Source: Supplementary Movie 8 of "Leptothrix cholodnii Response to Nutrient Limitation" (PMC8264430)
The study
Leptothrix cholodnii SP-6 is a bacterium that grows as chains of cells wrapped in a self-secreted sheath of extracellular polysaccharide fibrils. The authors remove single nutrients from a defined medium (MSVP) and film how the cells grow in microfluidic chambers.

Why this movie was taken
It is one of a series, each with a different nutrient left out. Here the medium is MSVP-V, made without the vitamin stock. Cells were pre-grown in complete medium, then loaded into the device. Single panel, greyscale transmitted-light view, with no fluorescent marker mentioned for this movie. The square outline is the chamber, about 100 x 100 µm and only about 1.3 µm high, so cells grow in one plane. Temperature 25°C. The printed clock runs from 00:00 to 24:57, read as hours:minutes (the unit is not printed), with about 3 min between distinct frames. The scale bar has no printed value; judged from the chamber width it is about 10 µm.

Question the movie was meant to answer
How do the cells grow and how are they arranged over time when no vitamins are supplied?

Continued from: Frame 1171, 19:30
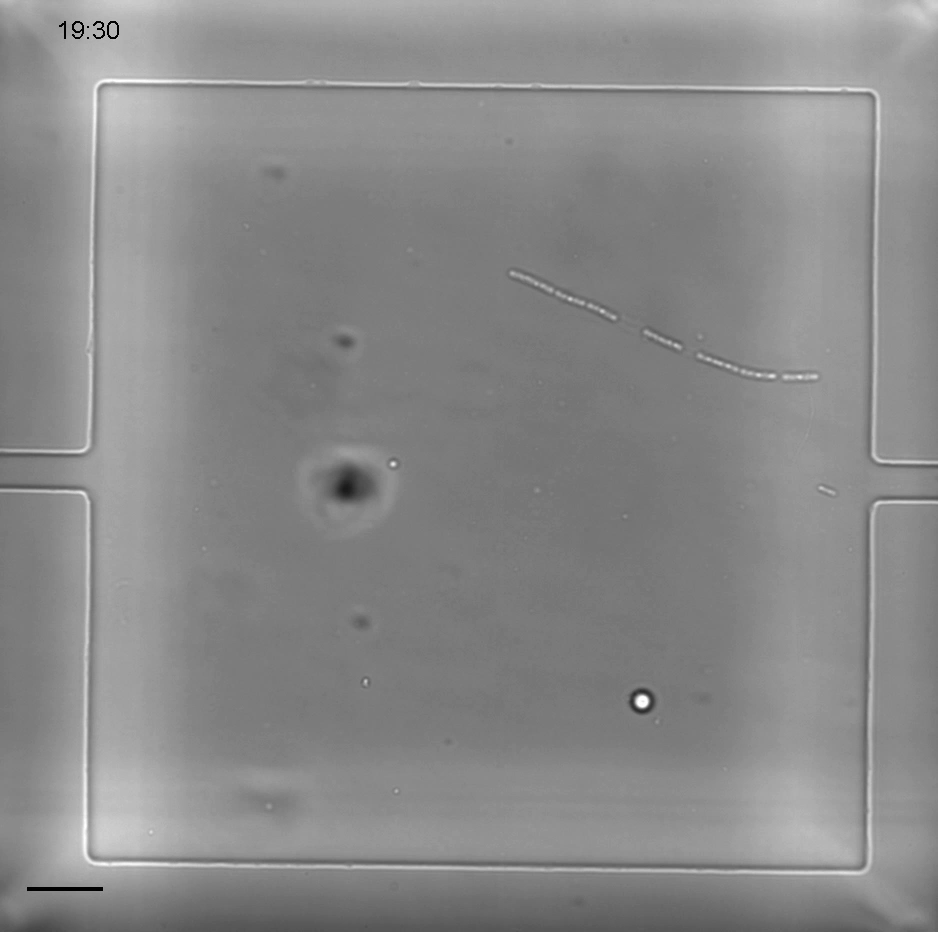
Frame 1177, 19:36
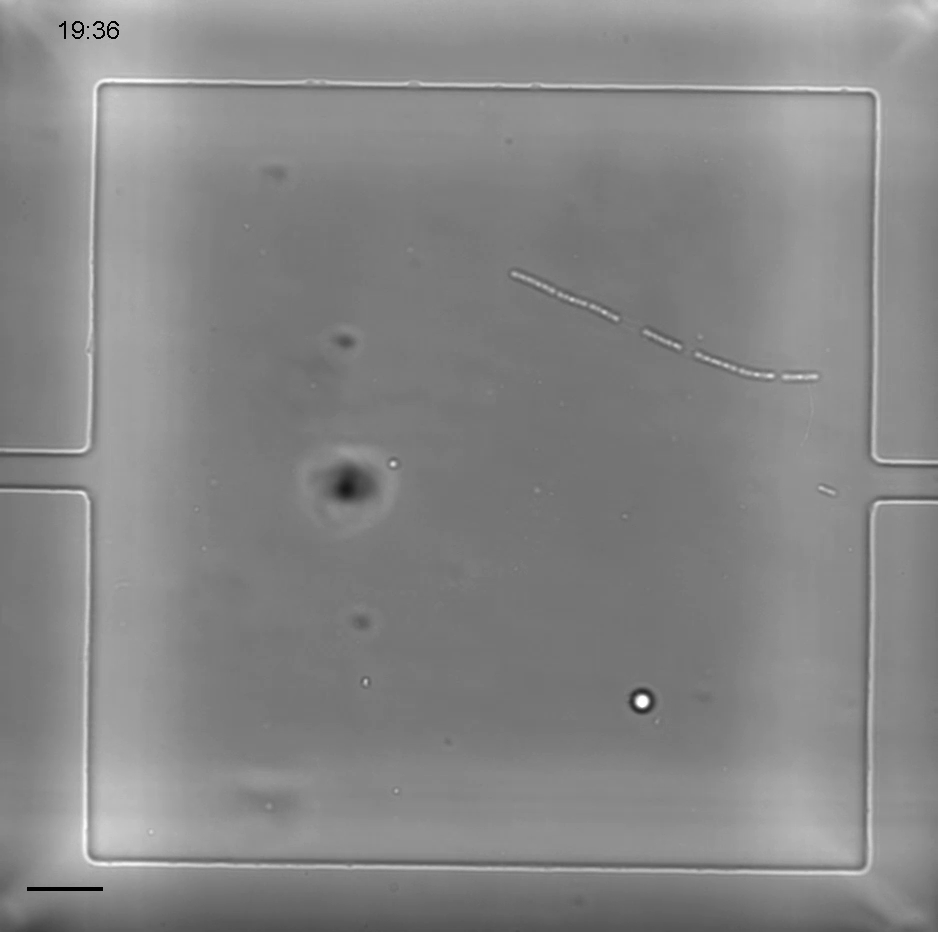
Over these six minutes, growth is too small to measure (about 0.2 µm expected), but two pieces of the filament slide bodily, so sliding is not simply elongation pushing cells outward. The longest piece shifts about 0.3 µm toward its neighbour without clearly lengthening, narrowing the oldest gap. The curved piece slips back about 0.5 µm within the first three minutes, then recovers roughly half of that by the end. It keeps its length; the gap behind it narrows and partly reopens. The outermost piece makes a smaller back-and-forth move in step with it, while the short piece stays put.

This is reversible wobble, the same kind that separated pieces have shown for hours, and not a lasting reversal. Opposite movements on either side of a stationary piece argue against uniform flow or stage drift, and a continuous chain earlier in the movie did not move this way. The cells therefore probably sit loosely in a shared sheath, where they can be nudged to and fro by elastic recoil, local adhesion and release, or the cells' own motility; no force is visible. The faint structure across the oldest gap persists. Vitamin status cannot be judged from so short a step.

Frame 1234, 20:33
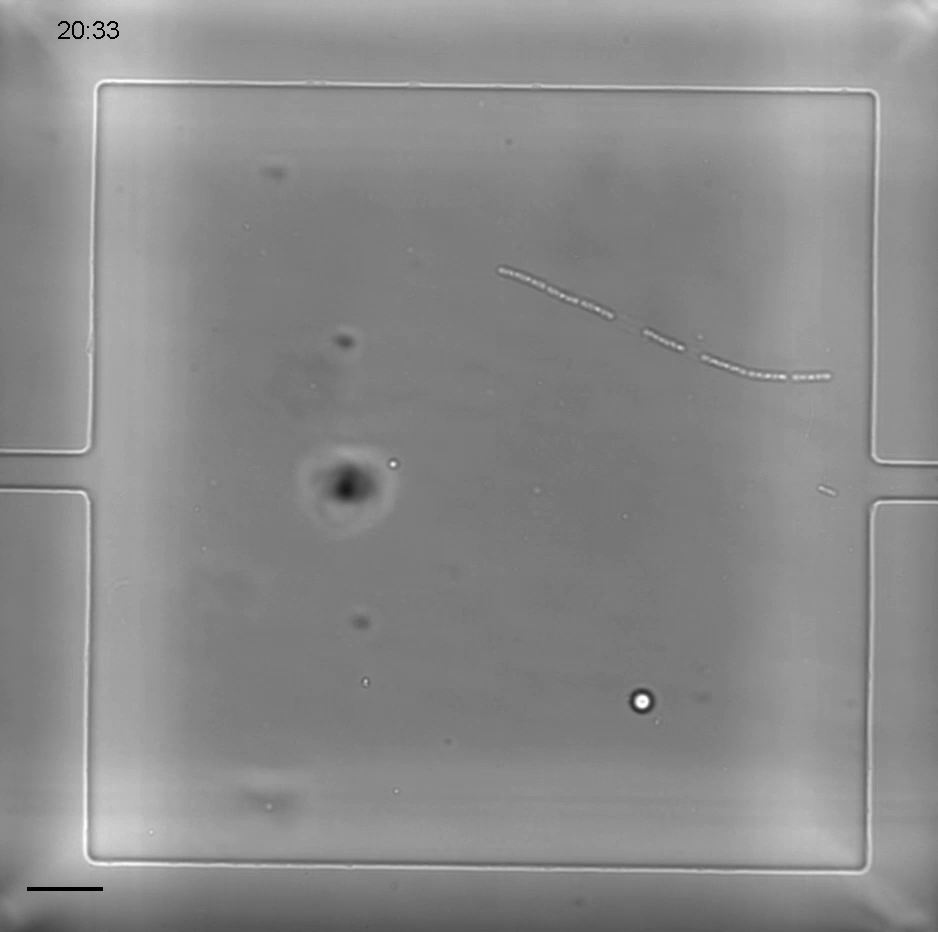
The cells keep growing without supplied vitamins, and the pieces of the filament now slide apart again after the brief inward slips. Total cell length rises by nearly 2 µm in 57 minutes, to about 37 to 38 µm. The linear pace therefore holds, with no sign that cofactor supply has run out.

The longest piece stays nearly in place until about 20:24, then slides roughly 0.8 µm outward within nine minutes, far faster than it elongates. The oldest gap reopens from about 3.5 to 4.4 µm, so the narrowing I noted was temporary. This stick-and-slip suggests that adhesion or sheath friction holds the cells until growth pressure or tension overcomes it, though neither force is visible. The faint structure still bridges that gap, as empty sheath would.

The curved and outermost pieces advance more gradually through the same fixed bend, while the short piece stays nearly still, lengthening slightly. The second rod does not grow.

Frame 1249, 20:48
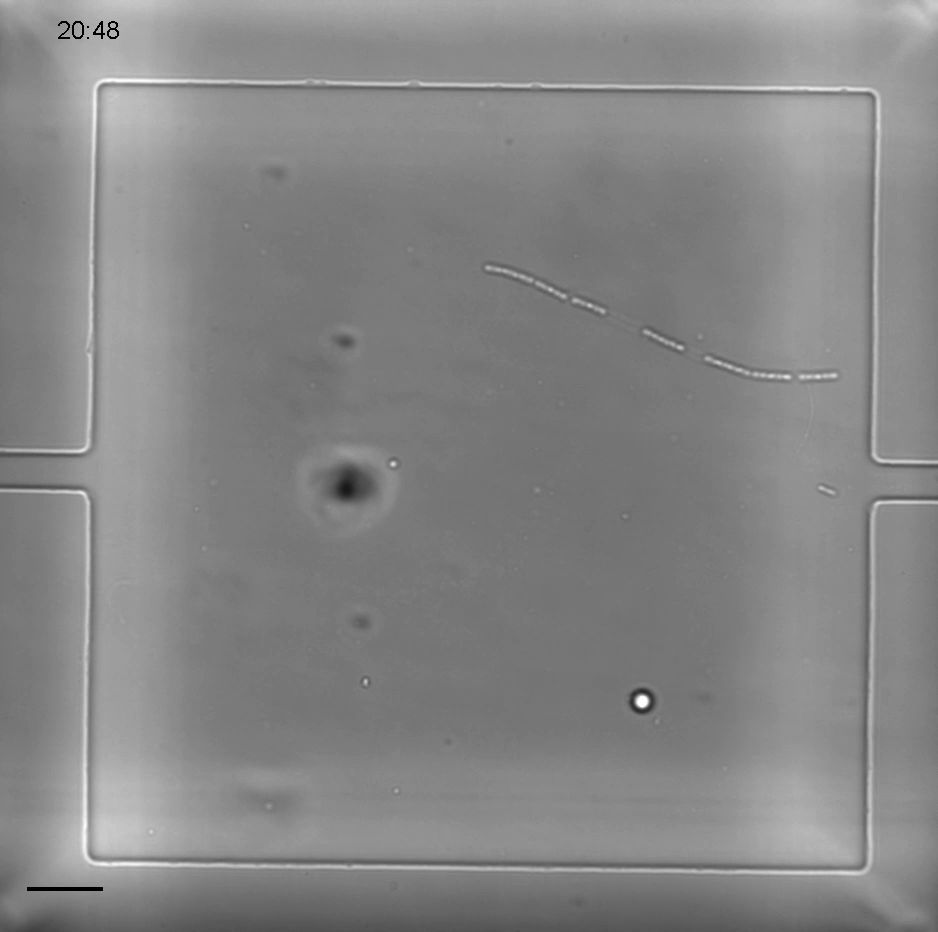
The longest piece of the filament now divides into two in-line pieces, while much of the movement is sliding rather than growth. A break about 0.8 µm wide opens roughly 5 µm from its inner end and is clear by about 20:42. The outer end advances about 1.7 µm but the inner end retreats only 0.9 µm; the break accounts for most of that difference. Daughter poles are probably separating where septation had already finished, so the cells still complete division without supplied vitamins.

The outward slide continues from the previous interval and is fastest in the first six minutes, widening the oldest gap to about 5.5 µm. The faint structure still spans it, as a sheath tether would. At the other end, the curved and outermost pieces move the opposite way, outward by 0.5 to 0.9 µm, while the short piece between the two sides stays still. Such divergence cannot come from uniform flow through the chamber. With only about 0.5 µm of total growth expected at the recent pace, released tension or adhesion probably contributes, though no force is visible, and cofactor status cannot be judged.

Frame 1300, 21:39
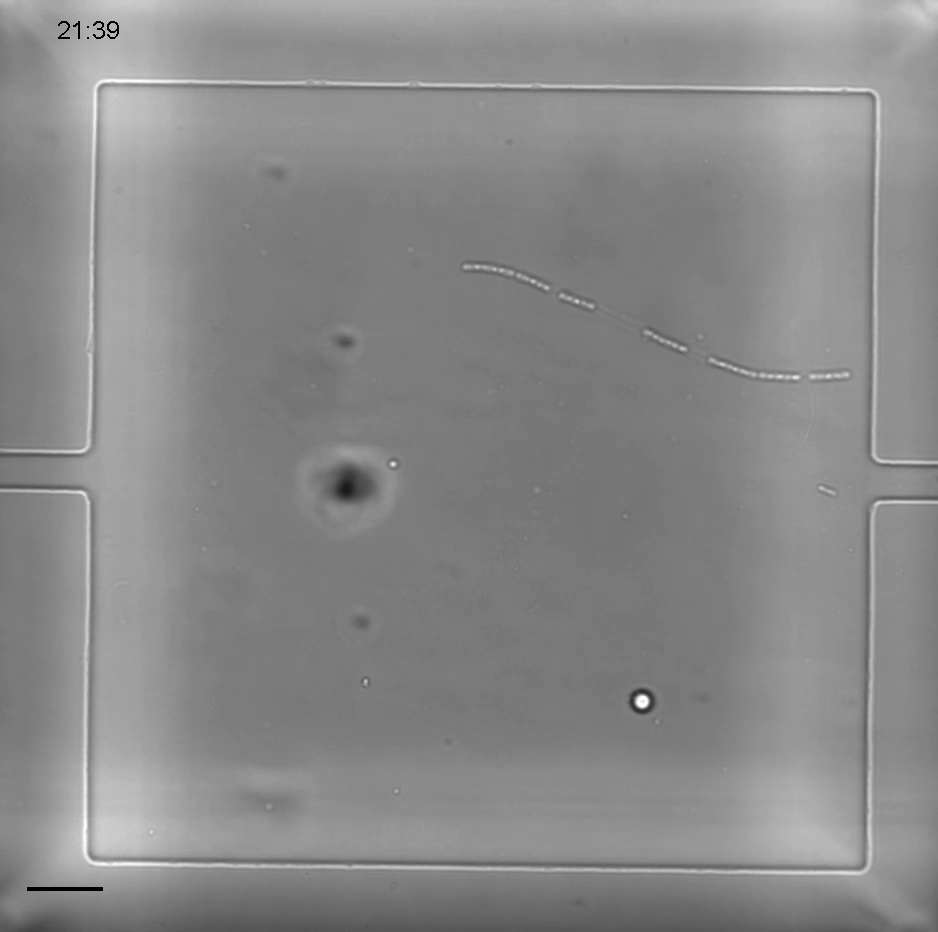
The cells keep growing without supplied vitamins, but the outer pieces travel farther than growth carries them. Total cell length rises by about 1.6 µm in 51 minutes, to roughly 39 to 40 µm. That still fits the steady pace near 2 µm per hour, so cofactor supply has not visibly failed.

The two daughters of the recent break barely move at first, then slip together by about 1 µm between 20:57 and 21:06. By 21:15 the outer daughter has moved on alone, opening their gap from about 0.8 to 1.6 µm. This order suggests they were still coupled during the slip, through sheath or contact, before the outer one came free.

The oldest gap reaches about 7 µm, and the two faint parallel edges across it have lengthened with it. A pair of lines this long, keeping the spacing of the cell flanks, is what an empty tube of sheath would give, and is hard to explain by fringes at the poles. The outer daughter curves to a new heading, its body following its own leading pole. The curved piece still threads its fixed bend, and the second rod does not grow.

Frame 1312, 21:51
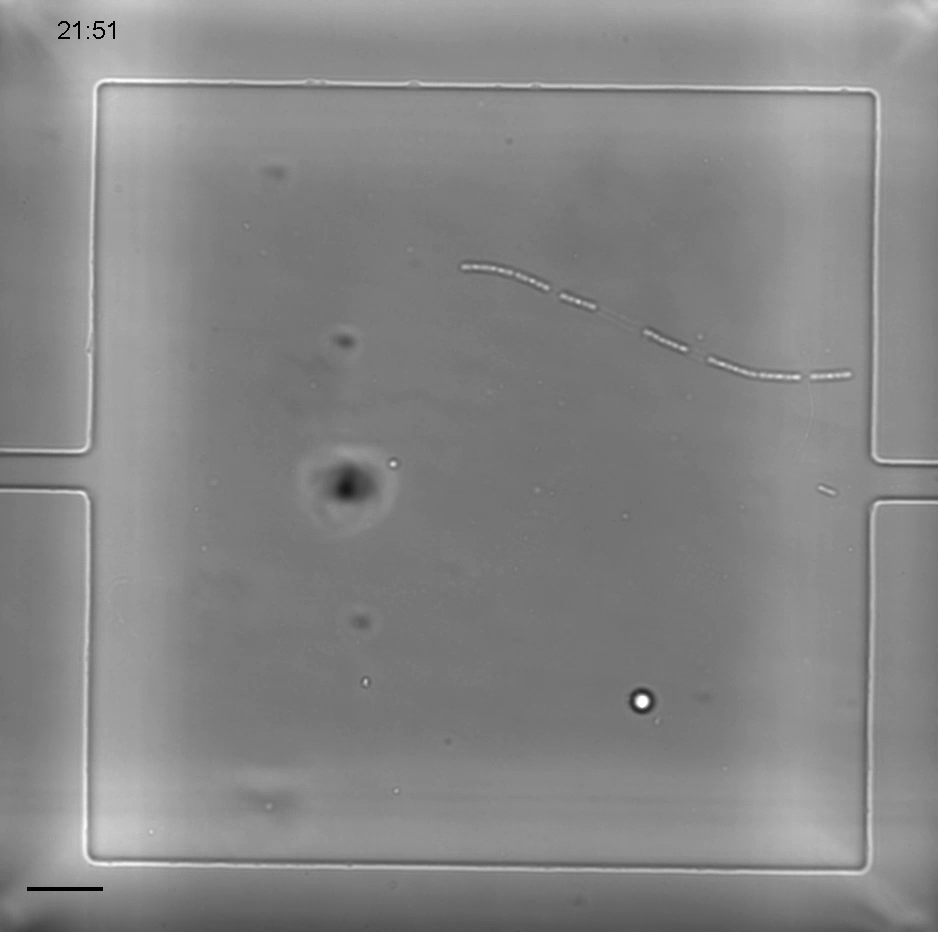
The filament is in a quiet phase: its pieces hold their places after the slips of the previous hour. No piece jumps or separates in these 12 minutes, and the outermost ends advance only about 0.2 to 0.3 µm, close to measurement error; the freed pieces merely wobble to and fro by a similar amount. About 0.4 µm of total growth is expected at the earlier pace, so this step shows neither continued growth nor a stall for lack of vitamins.

The recent daughters stay about 1.6 µm apart and the oldest gap stays near 7 µm. A pause after slipping fits stick-and-slip, with friction or adhesion probably holding the cells again. Two faint parallel edges still bridge the oldest gap, as empty sheath would.

A faint curved thread crosses the filament near the outermost break and runs toward the second rod. It has lain in the same place since the start of the movie, before the filament arrived, and does not move now, so these cells did not shed it; they have grown across it. It is probably old material stuck to the surface, of unknown composition. The second rod does not change.

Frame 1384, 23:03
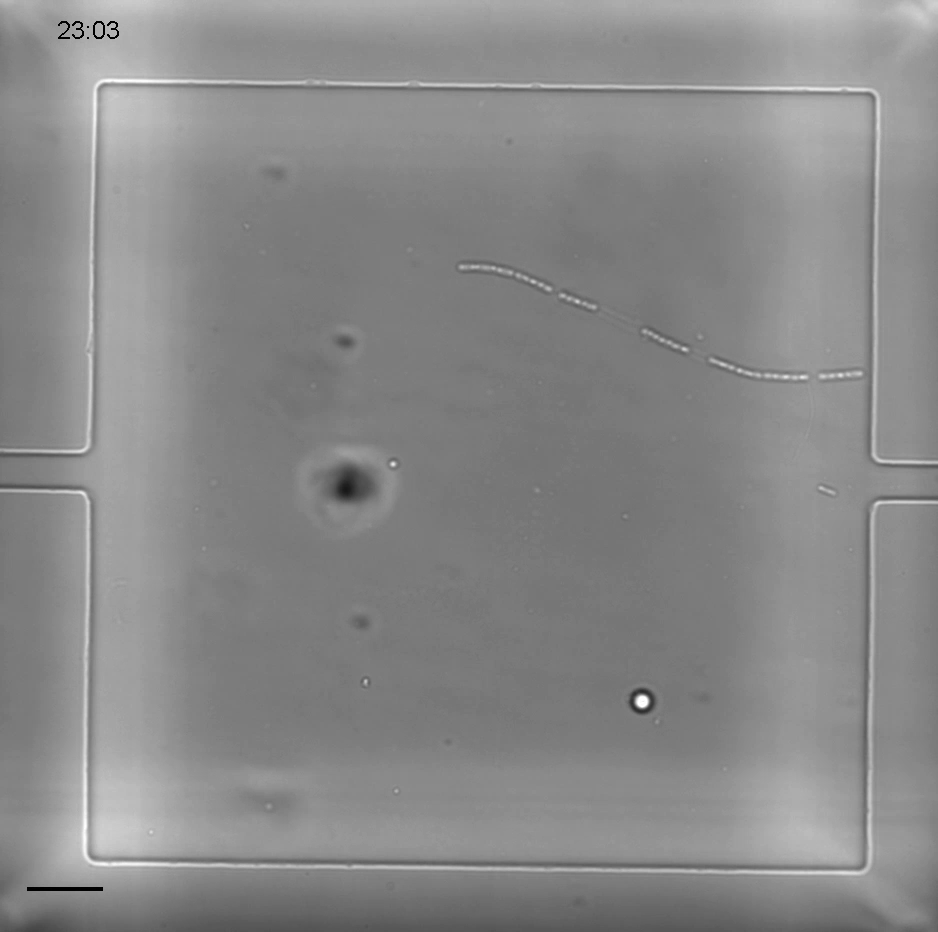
The cells are still growing without supplied vitamins, so the quiet phase was a pause in sliding and not a stall. All five pieces of the filament lengthen by roughly 5 to 10%, raising total cell length from about 40 to 43 µm in 84 minutes, counting from 21:39. That is slightly above 2 µm per hour, within error of the linear pace, so cofactor supply has not visibly failed.

The growth is now partly taken up inside the row. The gap between the recent daughters narrows from about 1.6 to 1.2 µm and the oldest gap shrinks slightly, with its two faint edges still visible. Inner poles are growing into space along the presumed sheath, perhaps because friction resists outward sliding.

The outermost piece instead advances steadily by about 1.4 µm, leaving its leading pole only about 1 µm from the chamber wall. The curved thread stays fixed while the outermost break moves past it, so the thread is not attached to those cell poles and does not stop the cells. The second rod does not grow.

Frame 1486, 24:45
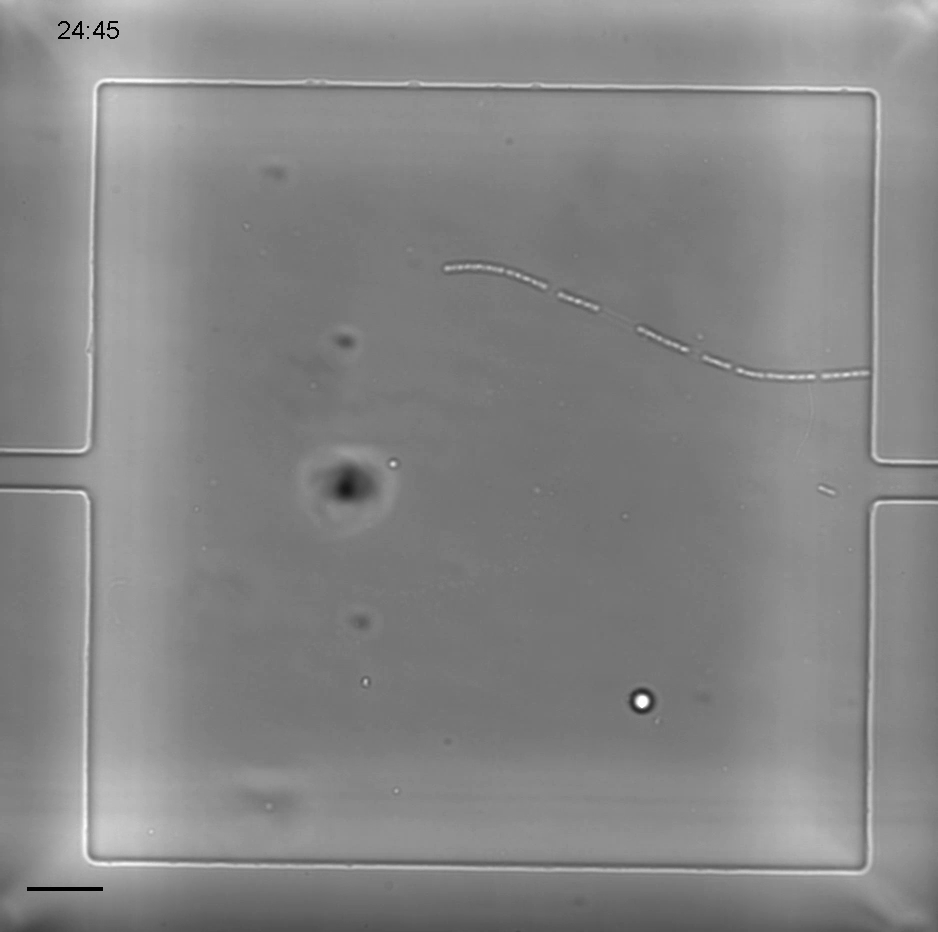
The cells still grow and complete divisions without supplied vitamins, even as one end of the row reaches the chamber wall. Total cell length rises from about 43 to 47 µm in 1.7 hours, slightly over 2 µm per hour, so cofactor supply has not visibly failed, although doubling at this rate would take about 14 hours.

The curved and outermost pieces first jump outward together at about 23:12, by 0.6 and 0.3 µm, and the outermost piece reaches the wall by about 23:30 to 23:36, where its leading pole stops. It stays straight and goes on lengthening, so its inner pole grows back into the gap behind it.

The curved piece then divides into daughters of about 4 and 10 µm, with a break clear by about 24:12, making six pieces. The outer daughter's leading pole hardly moves, while the inner daughter is displaced inward by about a micrometre, toward the short piece. With the outward route blocked, growth on this side is now taken up inside the row: the short piece also extends its inner pole into the oldest gap, which shrinks to about 5.6 µm, its faint edges persisting like empty sheath.

At the free end the longest piece still slides outward, with much wobble, reopening the recent daughters' gap to about 1.6 µm. The second rod does not grow.

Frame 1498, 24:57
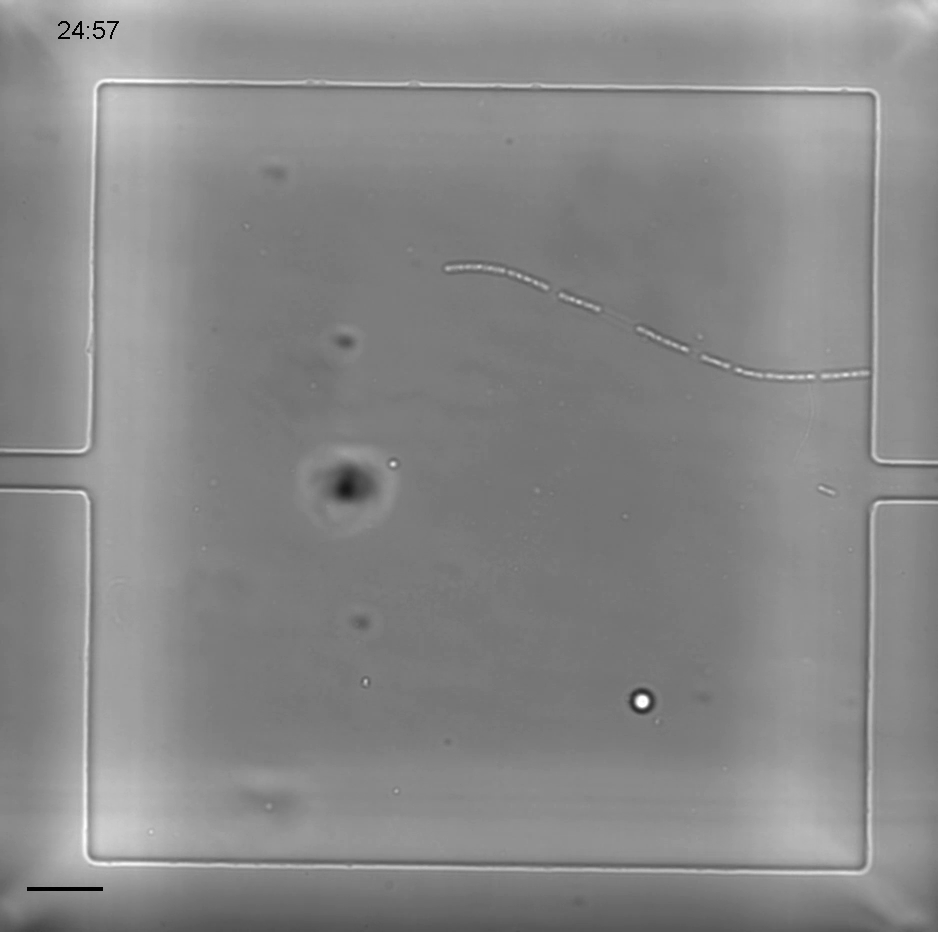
The row holds its arrangement over these last 12 minutes: six pieces stay in line and no new break appears. Growth of about 0.4 µm is expected, near the measurement limit, so this step alone cannot test vitamin status. The piece next to the oldest gap shifts perhaps 0.2 to 0.3 µm into it, within the usual wobble, and its faint parallel edges still join both sides. The outermost piece stays straight with its leading pole at the wall, so any growth there must push inward.

Over the whole movie, total cell length rises about ninefold, from roughly 5.3 to 47 µm, just over three doublings. Cells keep elongating and separating without visible lysis, at about 2 µm per hour through the later half. Carried-over cofactors, shared among more cells, could give this nearly linear growth, but traces or partial synthesis remain possible without a vitamin-fed control in this movie. The lasting alignment probably reflects the shared sheath. The second rod never grew.

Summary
*Leptothrix* cells elongate and divide across their long axis, and their sheath probably keeps the daughters in line. One rod or cell pair of about 5.3 µm (00:00) grew without supplied vitamins to about 47 µm (24:57), roughly ninefold or just over three doublings. Doubling took about 4.5 hours at first (04:33), nearly 6 hours by 07:42 and 12 to 14 hours late on. In absolute terms growth became nearly linear, near 2 µm per hour, as expected if carried-over cofactors were shared among more cells, though this is unproven.

The chain parted around 09:15 and made four pieces by 16:24, five by 20:48 and six by 24:12. The pieces stayed aligned and followed a fixed bend. Once separated, they wobbled back and forth and at times slipped a micrometre or more (14:00 to 15:40, 20:27 to 21:15), while the short middle piece stayed near its place. Two faint parallel lines bridge the oldest gap from about 15:00 onward, probably empty sheath. One end reached the wall by about 23:36. The curved thread near the second rod lay there from the start and never moved.

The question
The movie answers partly. Without supplied vitamins, these cells grow for a full day as one curved, single-file row, with repeated division and no visible lysis. The row is continuous until about 09:15, then becomes pieces separated by gaps but still aligned.

The companion movie in complete medium gives a comparison. There, filaments double in about 2.1 to 2.7 hours once growing, and reach over 70 µm by 10:30 with no gap wider than a cell joint. Growth here is therefore slower from the first hours and its gaps are unlike fed cells at that age. Gaps bridged by two faint lines also appear in the companion movie without phosphate, so they are not special to vitamins; they may accompany slower growth or nutrient limitation in general. These are separate runs, and this movie follows one lineage from cells pre-grown in complete medium, so it cannot prove that missing vitamins cause the slowing. B12 requirements are common in *Leptothrix* and *Sphaerotilus* strains (PMC11087309), which makes that cause plausible. The second rod never grew, and its identity and viability are unknown.

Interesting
First, growth shifts from roughly exponential to nearly linear while the pieces lengthen by similar fractions. A shared, fixed cofactor pool could do this; sheath drag or another shortage could too. I am confident of the slowing and unsure of the cause. Add vitamins back midway, singly and together, and vary the preculture.

Second, two faint parallel edges, about 0.9 µm apart, join cells across a gap of several micrometres, and none lies ahead of a free pole. Cells may be leaving an intact tube of sheath that holds the filament together. Cells of a related species, *L. ochracea*, are reported to leave their sheath as they advance (PMC5037351). I am confident of a real structure, less of its identity. Stain sheath polysaccharide live, or compare a sheathless mutant.

Third, pieces hardly move on their own before they part, then wobble by 0.1 to 0.3 µm between frames. Neighbours on the same side move in step, but the two sides move independently, so uniform flow is not the cause. Cells may be loose inside a stuck sheath, held by friction until growth pressure, tension or motility moves them. I am confident of the motion, not the mechanism. Track cells and labelled sheath together at faster intervals, with flow on and off.

